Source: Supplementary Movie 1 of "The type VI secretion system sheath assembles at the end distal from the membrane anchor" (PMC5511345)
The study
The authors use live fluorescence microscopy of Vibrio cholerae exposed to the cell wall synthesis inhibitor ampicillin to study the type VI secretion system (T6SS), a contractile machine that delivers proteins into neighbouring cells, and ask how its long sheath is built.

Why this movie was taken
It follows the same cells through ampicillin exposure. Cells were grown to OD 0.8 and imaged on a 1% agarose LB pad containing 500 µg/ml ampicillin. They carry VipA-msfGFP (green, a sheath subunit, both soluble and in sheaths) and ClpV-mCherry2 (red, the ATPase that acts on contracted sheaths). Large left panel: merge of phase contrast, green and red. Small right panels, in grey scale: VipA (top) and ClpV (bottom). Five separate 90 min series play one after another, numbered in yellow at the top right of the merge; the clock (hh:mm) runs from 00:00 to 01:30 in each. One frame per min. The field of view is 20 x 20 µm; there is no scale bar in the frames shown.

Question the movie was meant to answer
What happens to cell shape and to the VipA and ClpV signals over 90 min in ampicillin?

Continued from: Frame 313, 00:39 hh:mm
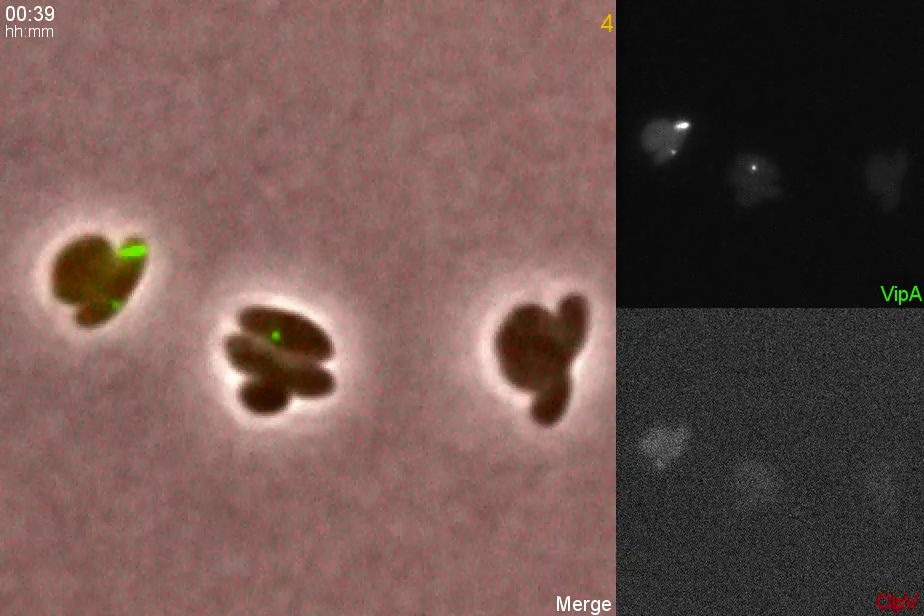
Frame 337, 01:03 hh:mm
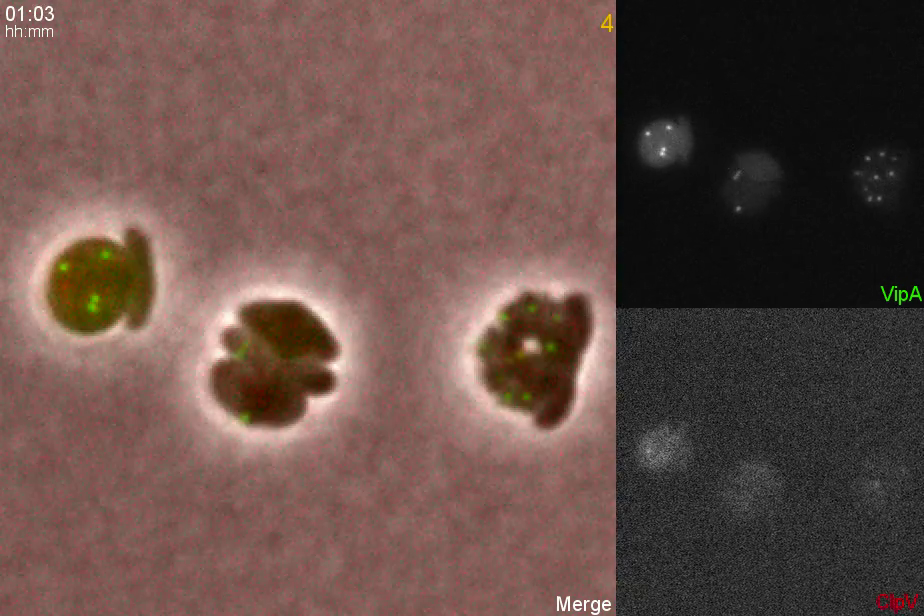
In the former dividing pair, T6SS assembly has switched on abruptly. Its shared swollen body had no clear VipA structures through 00:55, when a pale spot appeared inside; by 00:59 it held several foci, and now has about ten. Its diffuse VipA stays level and its total VipA rises only modestly over these minutes, so a new permission to assemble fits better than slow accumulation to a threshold. The pale region may be condensed periplasm, as described in V. cholerae spheres (PMC4401780), or a vacuole. With the scalloped outline it suggests membrane remodelling at the same time, though which drives which is unclear. Only one focus clearly carries ClpV, so most are probably short extended or stalled sheaths.

The lone cell's bulge has rounded up beside a strip of old rod, probably held by surviving wall. VipA foci have formed in the bulge since 00:40, so machines can assemble in newly expanded envelope.

The long side-by-side cell started cycling with a focus at 00:42 that gained ClpV at 00:44. A ClpV-free sheath of about 1.6 µm at 00:50 then became a ClpV-bound piece of about 1 µm at 00:51, probably by contraction. Its smaller neighbour kept a ClpV-free sheath from 00:47 to 00:51, but now shows only diffuse VipA.

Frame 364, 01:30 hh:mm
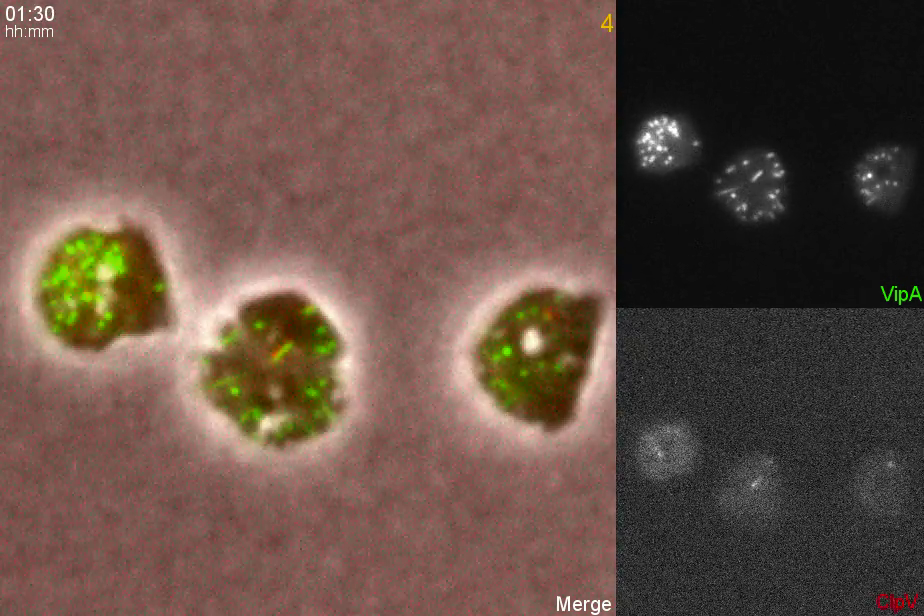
Nearly every swollen cell now divides its VipA among many T6SS structures, with a few long sheaths still cycling among them. The lone cell went from about four foci to dozens by steady addition. Its total VipA roughly doubled since 01:03 while its diffuse pool did not fall, so these cells are still accumulating VipA rather than only redistributing it. The side-by-side cells filled later, mainly after 01:17. In these cells more than half of the foci stay in place from one minute to the next, but only about a third for three minutes. ClpV marks few, so many may be short extended or stalled sheaths.

In the smaller side-by-side cell, a ClpV-free VipA sheath of about 2.2 µm stood from 01:24 to 01:29. A thicker, ClpV-bound piece of about 1 µm now lies along its former path, the halving expected of contraction (PMC4632598). A separate structure in the neighbour lay nearly end to end with it at 01:24 to 01:25. The former pair grew a sheath of about 2 µm by 01:17, gone by 01:21.

Walls kept yielding: the lone cell's rod strip merged into its body by about 01:21, while the former pair's scalloped edge smoothed as its pale compartment enlarged. Scalloping therefore need not accompany many foci.

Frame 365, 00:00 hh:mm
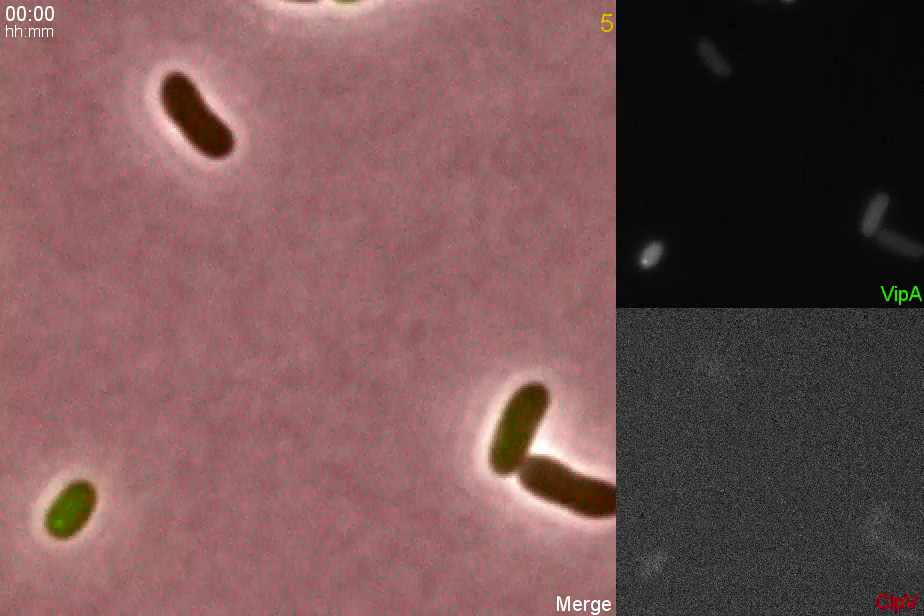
The T6SS is nearly silent as this fifth series begins with new Vibrio cholerae. The walls still hold rod shape: the cells are about 1.1 to 1.3 µm wide and range from a short oval of about 2 µm to rods just over 3 µm long, with no bulges.

Only the short cell has a discrete VipA structure, a small focus near one pole over the strongest diffuse pool. It lacks detectable ClpV, so it may be a short or end-on extended sheath. The other fully visible cells hold only diffuse VipA, and ClpV forms no foci anywhere, so no sheath is visibly being dismantled. Subunits are therefore present but mostly unassembled, probably between rounds or awaiting initiation.

The two touching rods may be recent sisters, but their unequal VipA could equally mean unrelated neighbours. This quiet baseline, with isolated cells, should show whether assembly rises during ampicillin exposure without close neighbours, though earlier activity varied widely.

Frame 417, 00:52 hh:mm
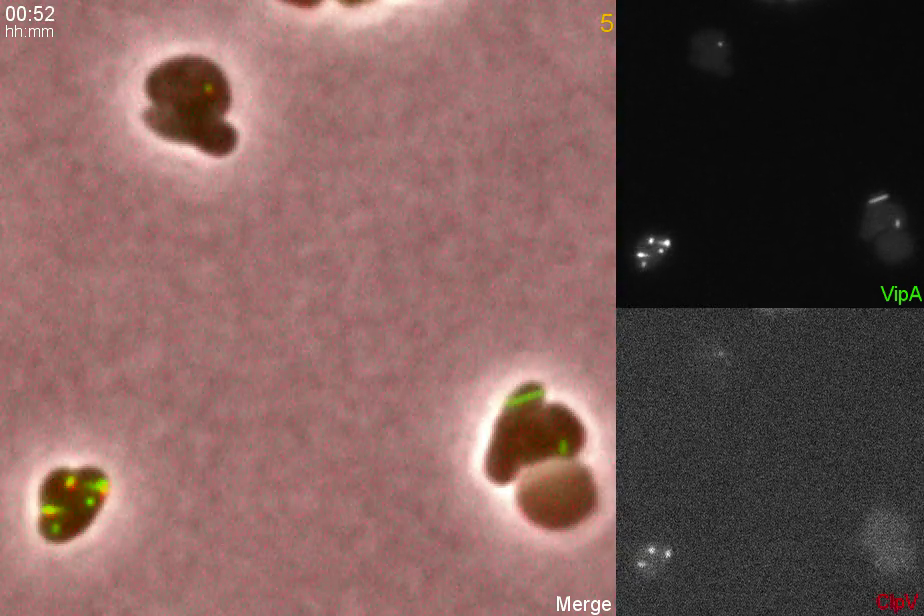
With plenty of space around them, these Vibrio cholerae lose wall control while T6SS wakes from near silence, but the two need not go together. The short oval cell had assembled a VipA sheath by 00:03 and held one of 1.7 to 2 µm, running lengthwise, from 00:17 to 00:20, before visible wall failure; it became lobed only at about 00:50. Orientation can therefore lengthen sheaths without swelling. Its diffuse pool has faded into many structures, several with ClpV, so some are probably contracted and being dismantled.

The right rod also built a polar sheath at 00:11 to 00:15, while still a rod, which shrank to a ClpV-associated spot at 00:16. Crossed sheaths at 00:36 to 00:39 became ClpV-bound by 00:41. Now a ClpV-free, probably extended sheath of about 1.2 µm spans an end still held to near rod width, with a shorter one in its bulge.

The upper rod blebbed near its middle by 00:24 and the right rod by about 00:35, again consistent with midcell weakness. The upper bulge now holds one ClpV-positive focus. The right rod's lower neighbour paled slowly before any bulge was obvious, then ballooned abruptly at 00:28 to 00:29. It keeps its diffuse VipA but forms no sheaths, so it has lost density without complete lysis.

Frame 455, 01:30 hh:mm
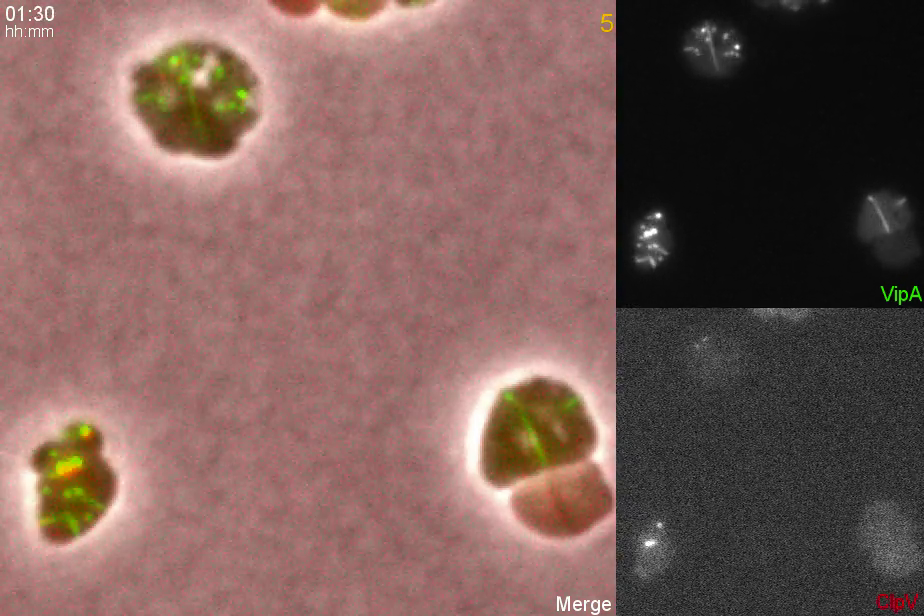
T6SS assembly surges late in ampicillin even in well-separated cells, so close neighbours are not needed. The upper cell built only a few passing foci up to 01:09, had one or two VipA foci as pale spots appeared at 01:11, and held over a dozen by 01:17. This repeats the rapid switch in the fourth series' former pair, perhaps reflecting changed membranes offering more initiation sites. The pale spots may be condensed periplasm or vacuoles. Its total VipA has also about tripled since 01:00, so protein accumulation adds to the surge.

Full-span polymerisation still works. The right cell, its lobes now merged, held a long ClpV-free sheath at 01:22 that became short ClpV-bound pieces at 01:23, and it has since built another of about 2.5 µm. The upper cell holds a thin sheath of nearly 3 µm. Neither carries clear ClpV, so both are probably extended, again tracking the enlarged bodies.

The short cell keeps recycling subunits. Its ClpV-free sheath of about 2.3 µm at 01:04 became a ClpV-bound one of about 1.4 µm at 01:05, probably by contraction, and many short structures followed; a ClpV-bound mass is there now. Meanwhile new lobes grew from one end from about 01:17, so wall failure continues. The pale cell stays sheathless despite retaining diffuse VipA and ClpV.

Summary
In the T6SS cycle, known from other work, VipA/VipB polymerises from an envelope-anchored baseplate, the sheath contracts to about half its length to fire, and ClpV recycles its subunits (PMC4632598). At 00:00 in each series, the cells are rods or ovals, and their few VipA structures reach roughly one cell width. T6SS activity ranges from busy (series 1) to nearly silent (series 5). Ampicillin blocks wall cross-linking while growth continues, so cells elongate, then bulge, from about 00:14 to 00:52, often near midcell, as in other V. cholerae (PMC4401780). Turgor probably drives this. By 01:30 most lobes have merged into wide bodies, some with pale compartments (condensed periplasm or vacuoles), and a few cells had probably lysed. T6SS keeps cycling throughout: VipA sheaths of about 2.5 to 3.5 µm cross swollen cells and are repeatedly replaced within a minute by ClpV-bound pieces about half as long or shorter. Many cells also fill with short VipA structures, mostly after 00:57. Some swollen cells stay sheathless, so size permits long sheaths without triggering assembly.

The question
The movie answers clearly for shape and VipA, and partly for ClpV. Rods become large rounded or lobed bodies (series 1, 00:00; series 4, 01:03; series 5, 01:30), with projected area up about two- to threefold. VipA shifts from sheaths about one cell width long to some spanning the enlarged bodies (series 3, 01:10; series 5, 01:30) and, in many cells, numerous foci. Total VipA per measured cell or touching pair rises about two- to sixfold, so the cells probably go on making it. ClpV also rises and stays mostly diffuse, with foci on shortened VipA structures, so disassembly continues. Its weak signal limits exact figures, and thicker cells contribute to brighter diffuse signal. Minute intervals miss contraction itself, and without an untreated 90-minute series, drug effects cannot be fully separated from time on the pad.

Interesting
First, VipA foci can multiply within minutes, near the appearance of pale compartments (series 4, 00:55 to 01:03; series 5, 01:11 to 01:17). Membrane changes may create initiation sites, while rising VipA feeds later growth in number. The burst is clear, its cause uncertain. Late foci also tend to stay in place longer than early structures in most cells. Co-imaging a baseplate or membrane-complex protein with a membrane dye would separate new initiation from stalled sheaths or aggregates.

Second, some pale cells keep diffuse VipA but no sheaths (series 3 from 01:07; series 5 throughout). Lost membrane energy or leakage of small solutes could halt assembly; their VipA does not fall. I am fairly sure of the pattern, not the mechanism. Membrane-potential and permeability dyes, plus photobleaching of VipA, would test this.

Third, one long, ClpV-free sheath seemed to stay extended for about 23 minutes (series 3, 01:05 to 01:28), while others nearby contracted, so firing need not follow automatically once the sheath spans the cell. Confidence is moderate, because replacement between frames is possible. Second-scale imaging with a photobleached mark on the sheath would show whether it persists.

